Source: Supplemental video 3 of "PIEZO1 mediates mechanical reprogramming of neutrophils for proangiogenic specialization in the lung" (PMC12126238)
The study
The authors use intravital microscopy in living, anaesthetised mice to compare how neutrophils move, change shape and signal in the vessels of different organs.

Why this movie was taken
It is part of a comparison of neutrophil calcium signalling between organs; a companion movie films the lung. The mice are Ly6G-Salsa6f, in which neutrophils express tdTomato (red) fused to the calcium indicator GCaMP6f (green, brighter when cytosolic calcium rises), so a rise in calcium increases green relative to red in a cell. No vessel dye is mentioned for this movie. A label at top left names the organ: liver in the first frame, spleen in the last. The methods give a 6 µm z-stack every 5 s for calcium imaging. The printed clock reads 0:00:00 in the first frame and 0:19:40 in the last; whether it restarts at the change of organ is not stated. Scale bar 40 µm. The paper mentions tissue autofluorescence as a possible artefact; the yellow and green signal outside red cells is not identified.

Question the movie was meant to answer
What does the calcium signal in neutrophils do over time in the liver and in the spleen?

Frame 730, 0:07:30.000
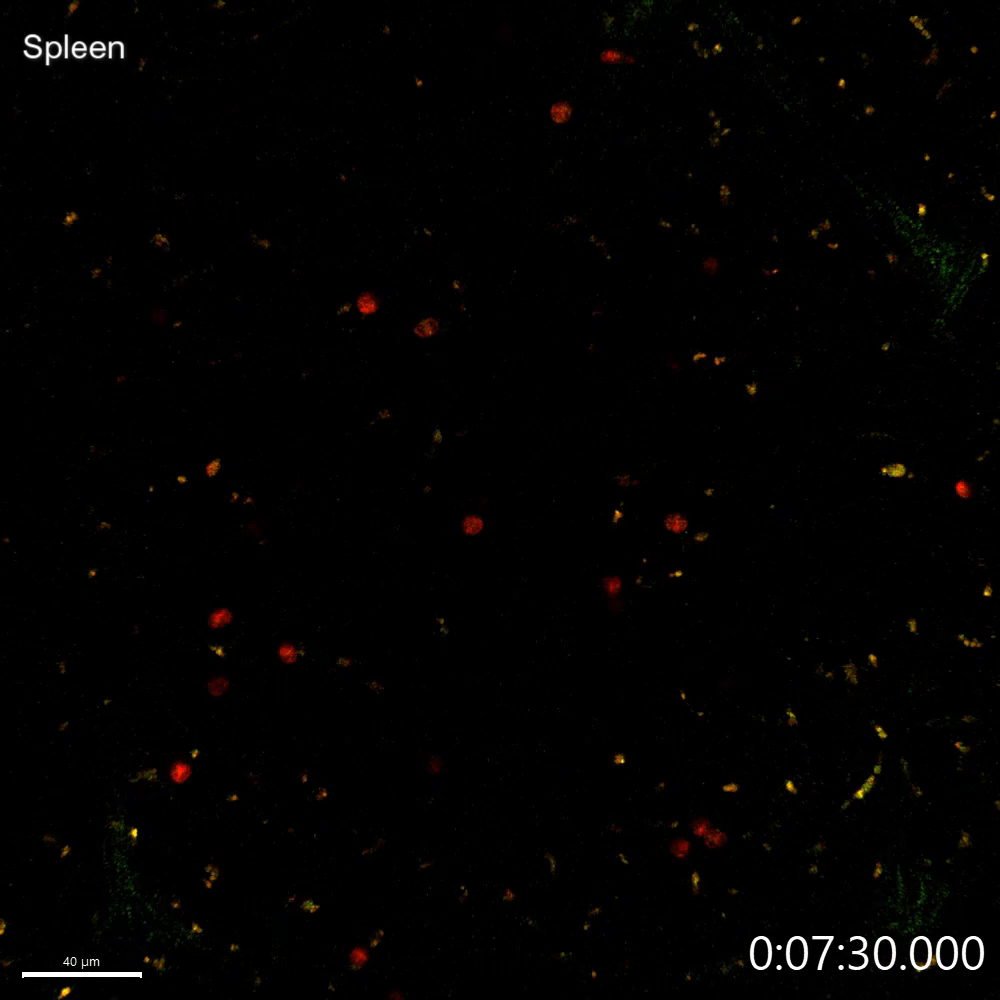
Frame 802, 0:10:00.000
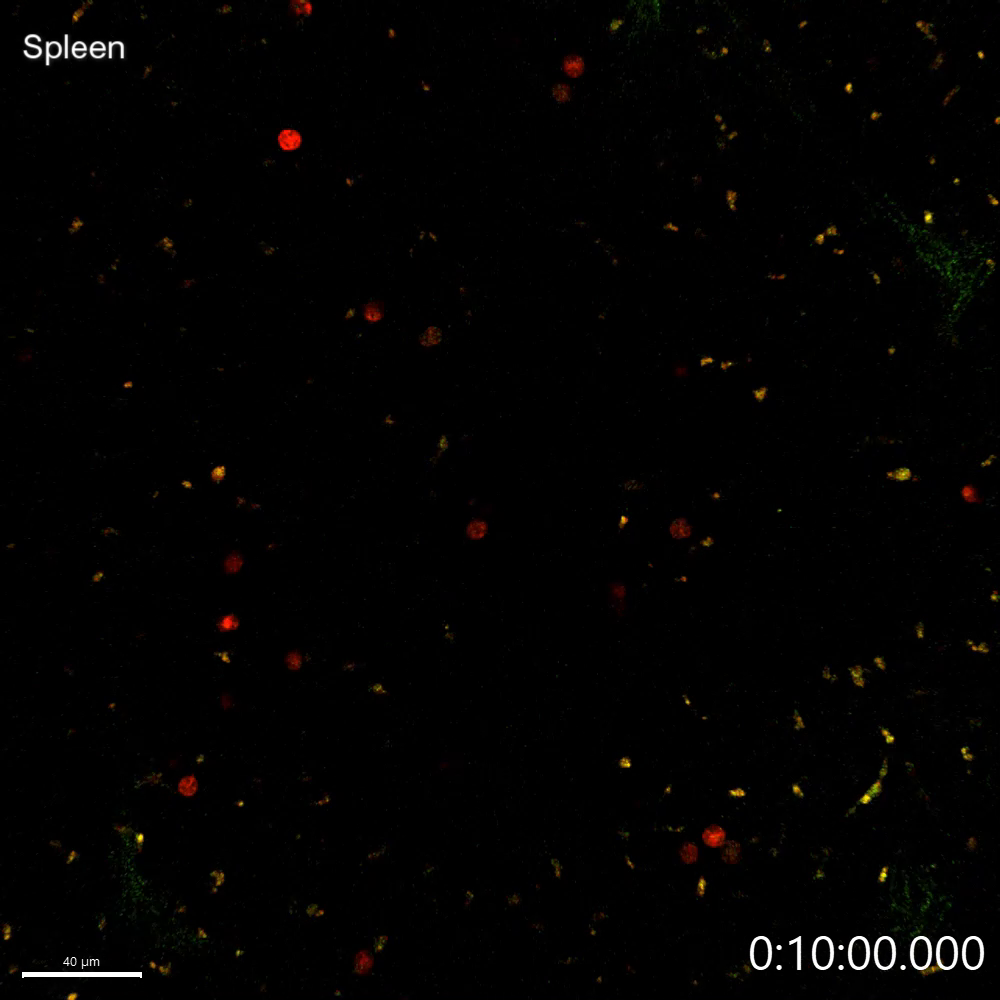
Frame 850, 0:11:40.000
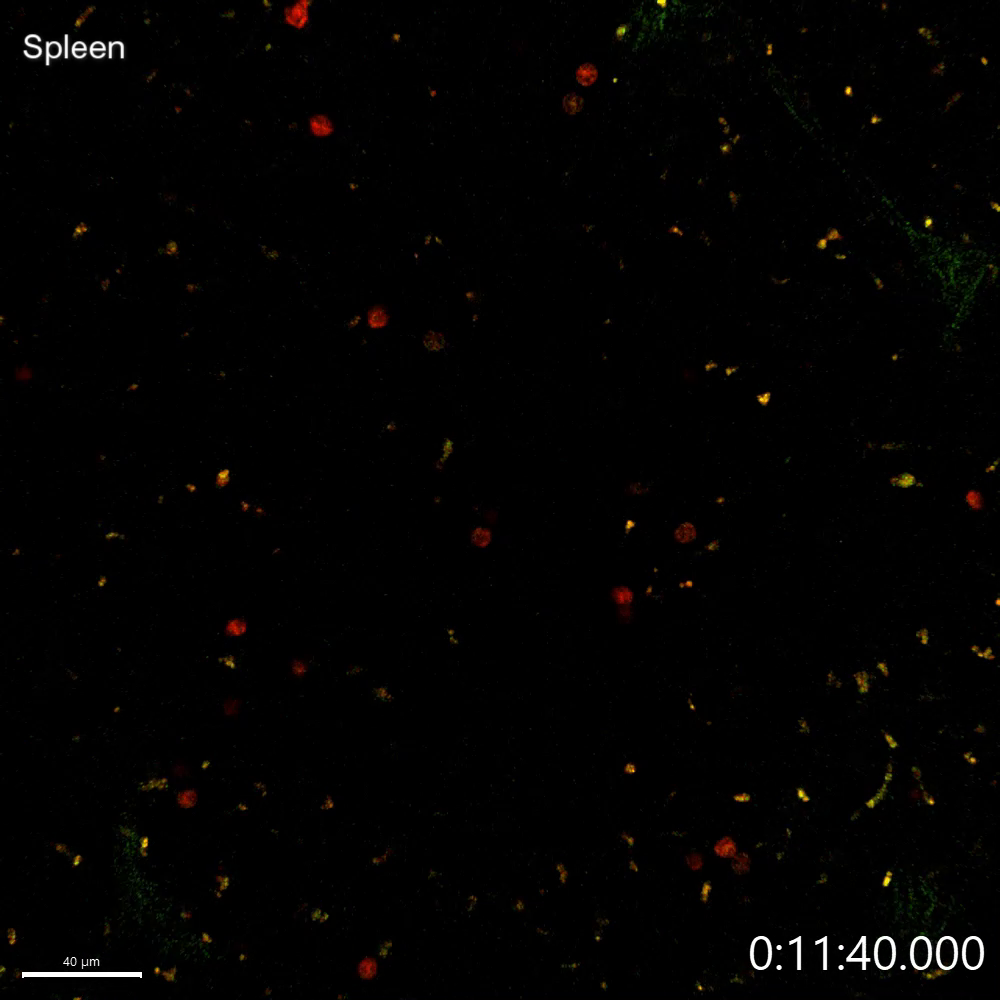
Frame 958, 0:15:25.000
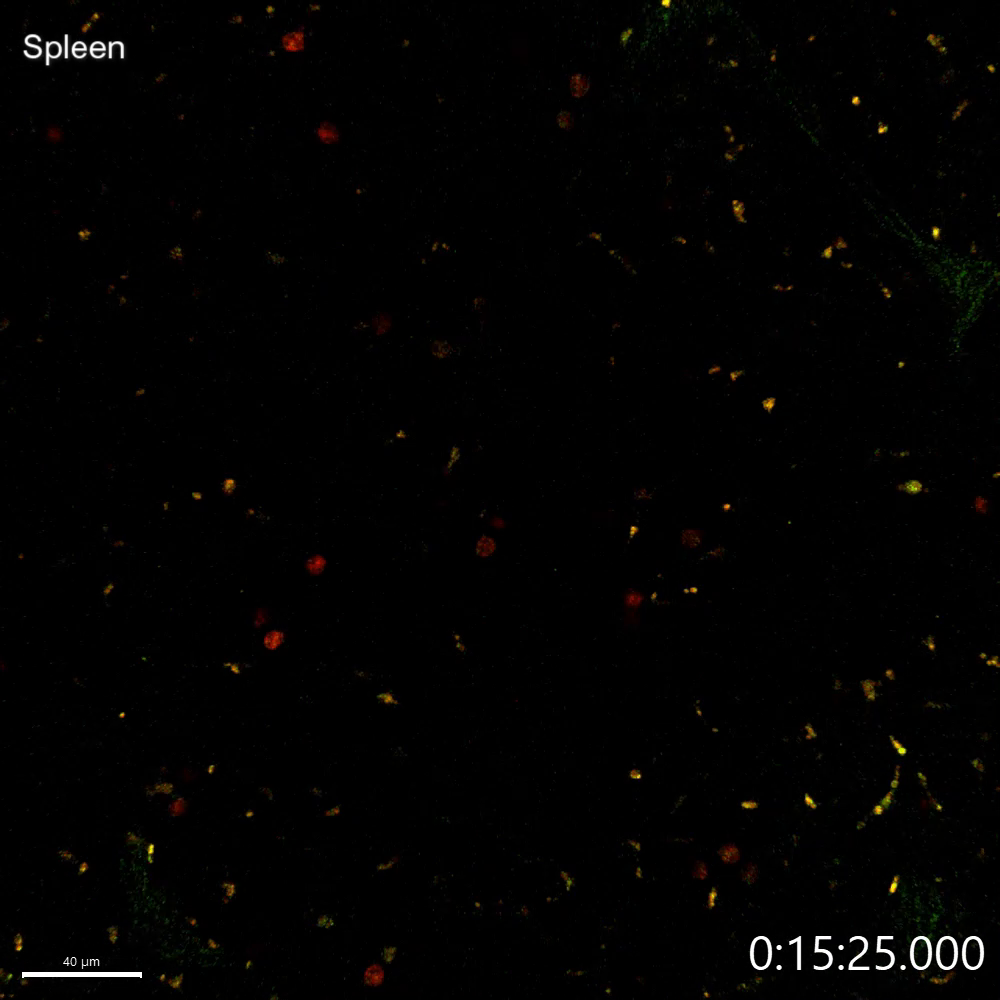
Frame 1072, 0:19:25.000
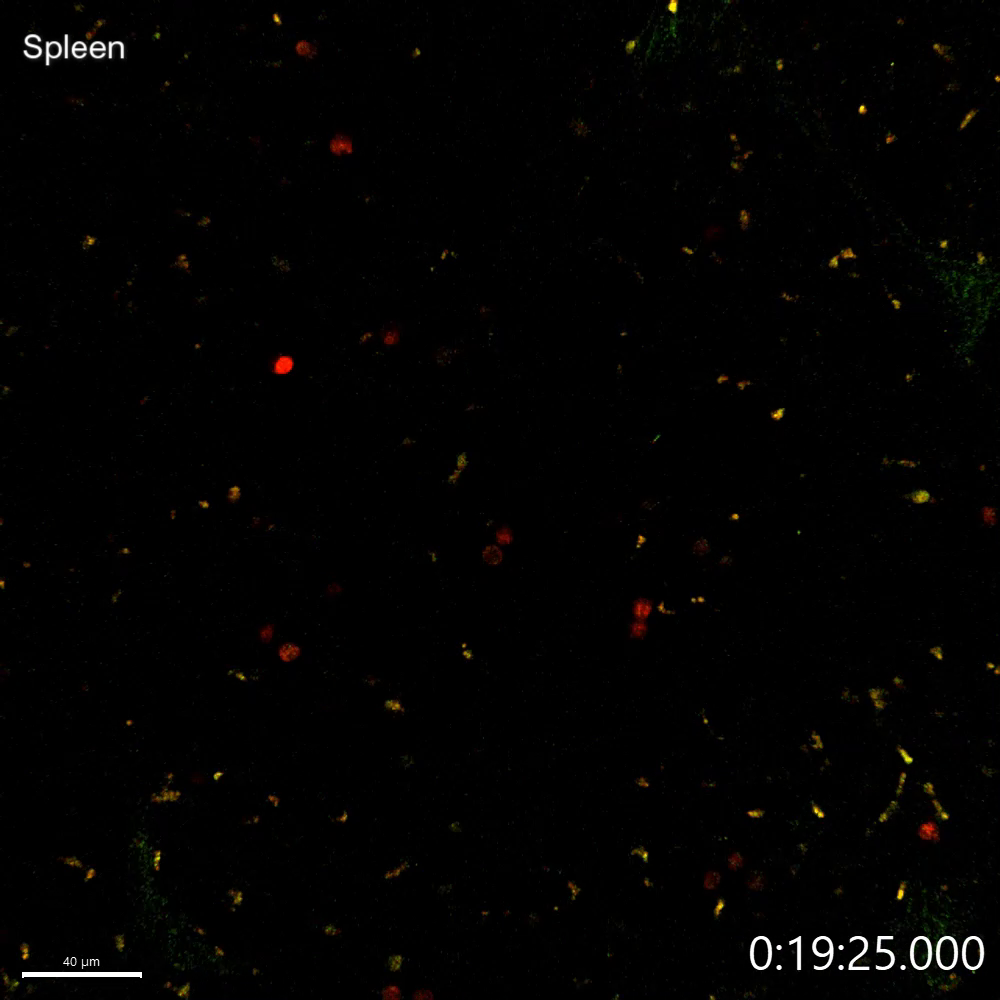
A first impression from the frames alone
A double calcium signal comes just before a lodged cell sends out a protrusion and starts creeping. Seen in frames and notes: the cell is rounded and low in calcium to 10:55, peaks at 11:00 and 11:10, is back at baseline by 11:15, extends a tongue by 11:15-11:25, and later creeps about 8 µm by 15:25 with a low ratio. Inference: a brief calcium burst may start polarization, while continued crawling needs no further signal. Calcium can regulate actomyosin and adhesion (established knowledge), but this is one cell partly cut by the field edge.

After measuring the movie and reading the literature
Rare spleen neutrophil calcium flashes, not shown to start movement
Two mouse spleen neutrophils show real calcium flashes of roughly 10 to 25 seconds; the one picked out was already moving before its flash and the other did not crawl off afterwards, so the movie does not show that calcium starts movement.

What speaks against the finding comes first. The claim that calcium starts movement needs a resting cell before the flash, many aligned events and a blocking experiment. The picked cell was not resting, only two events exist, and no blockade was filmed in spleen.

The flash itself is real. The green/red ratio jumps from about 0.13 at 10:55 to 0.45 at 11:00, dips to 0.30 and returns to 0.45 at 11:10, then is 0.18 at 11:15. Red is steady at the first peak, the rise fills the cell and the other tracked neutrophils stay near baseline. One middle sample makes the double peak uncertain.

The cell entered from the top edge in the preceding minute or so, advancing 4.7 µm/min, then slowing to 1.3 µm/min before the flash. A bulge is visible at 10:55. After the first peak a lobe extends 1.4 µm and then retracts 1.7 µm; a longer advance follows with no calcium. In fairness to the first reader, only 6 of 51 windows in the settled phase match that 1.4 µm. A third of the reported 8 µm creep is field drift, and the field edge cuts the outline.

A recheck overturned my own first count of one. The middle cell of a still, round trio also flashes, ratio about 0.10 to 0.76, fading over about 20 s, while both neighbours stay red. It becomes more lobed within the next minute but does not leave. So movement started by calcium is shown in 0 of 2 events; a less regular outline follows in 2 of 2, with too little baseline to imply cause. This cell was round when it flashed, which also weakens deformation as a general cause. The total is 2 events against 34 spleen and 0 against 24 liver tracks, a floor because some orange objects remain unclassified.

The paper covers the ordinary part: spleen signals are less frequent than in lung, about 4% of neutrophils in Fig. 2E, with no link between ratio and speed. Supplemental Fig. 8F and Fig. 1 show spleen shape and motion without calcium. Only the movie legend, 'No Ca2+ events', is too strong. Calcium between arrest and polarization is reviewed in PMC3392659, calcium with deformation in inflamed lung is in PMC13419584, and T-cell calcium precedes pauses in PMC5747518. What remains is two counter-examples to a legend, with cause untested.

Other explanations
1) Calcium triggers polarization and creeping (first reader). For: lobe lengthens 1.4 µm over 11:00-11:20, only 6 of 51 settled-phase windows match it; the second cell also becomes lobed about 25-60 s later. Against: faster advance and a bulge before the flash, then retraction; later advance without calcium; second cell did not leave; at least 8 other automatically tracked late-starting spleen cells moved 5.9 µm or more with no accepted event, though some tracks may swap cells. About 12%.
2) Deformation or adhesion causes calcium. For: bulge and slowing just before the flash; paper's Fig. 2F. Against: the second cell flashed while round and still; none of the other 23 spleen tracks that start after frame 525 gave an accepted event; no vessel dye or inhibitor. About 30%.
3) Calcium accompanies a pause, as in T cells (PMC5747518). For: both flashes fall in slow or still periods. Against: slowing began about 35 s before; most resting cells never flash. About 20%.
4) Artefact (flicker, overlap, focus). Against: neighbours steady, red steady at first peak, whole-cell rise. About 5%. About 30% that the two peaks are one event with a poor middle sample.

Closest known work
Nearest opened: PMC12126238 (source, passages and figures): same reporter and organ; spleen transients plotted as rare; left over is only the timing in single cells.
PMC13419584 (preprint, opened passages): Salsa6f neutrophils in LPS-inflamed lung, calcium rises accompany deformation, reduced by GsMTx4; other organ, inflamed.
PMC3392659 (review, opened passages): Orai1 calcium influx at LFA-1 sites between arrest and polarization under shear; already states the first reader's mechanism.
PMC5747518 (opened passages): Salsa6f T cells, calcium peaks precede pauses, opposite sign to 'calcium starts creeping'.
PMC11658764, PMC11927589: abstracts only; calcium at LFA-1 clusters after arrest; STIM-dependent adhesion-induced calcium and spreading.

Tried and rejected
My first count of one spleen event was wrong: the track search used whole masks and hid the second event inside a merged trio; a local search recovered both events. Rejected candidates: frame 653, track swap onto an arriving cell beside an autofluorescent object; frame 1041, merged mask, cell stays red; ~2x cases at 725-1031 and 851, small dim masks without a green rise. Left unclassified from a check: an orange object at y 753, x 889, frames 515-525 (ratio 0.44-0.63), and single-frame hits at 519, 523, 549, 957 and 993 not viewed up close; they could be further events or moving autofluorescence, so two is a floor. Flicker rejected with neighbours; duplicate or spliced frames checked with the clock. A check failed, rerun as 13. Tests the claim needs that cannot be run here: faster sampling, uncropped outline, many aligned events, calcium or Piezo1 blockade in spleen.

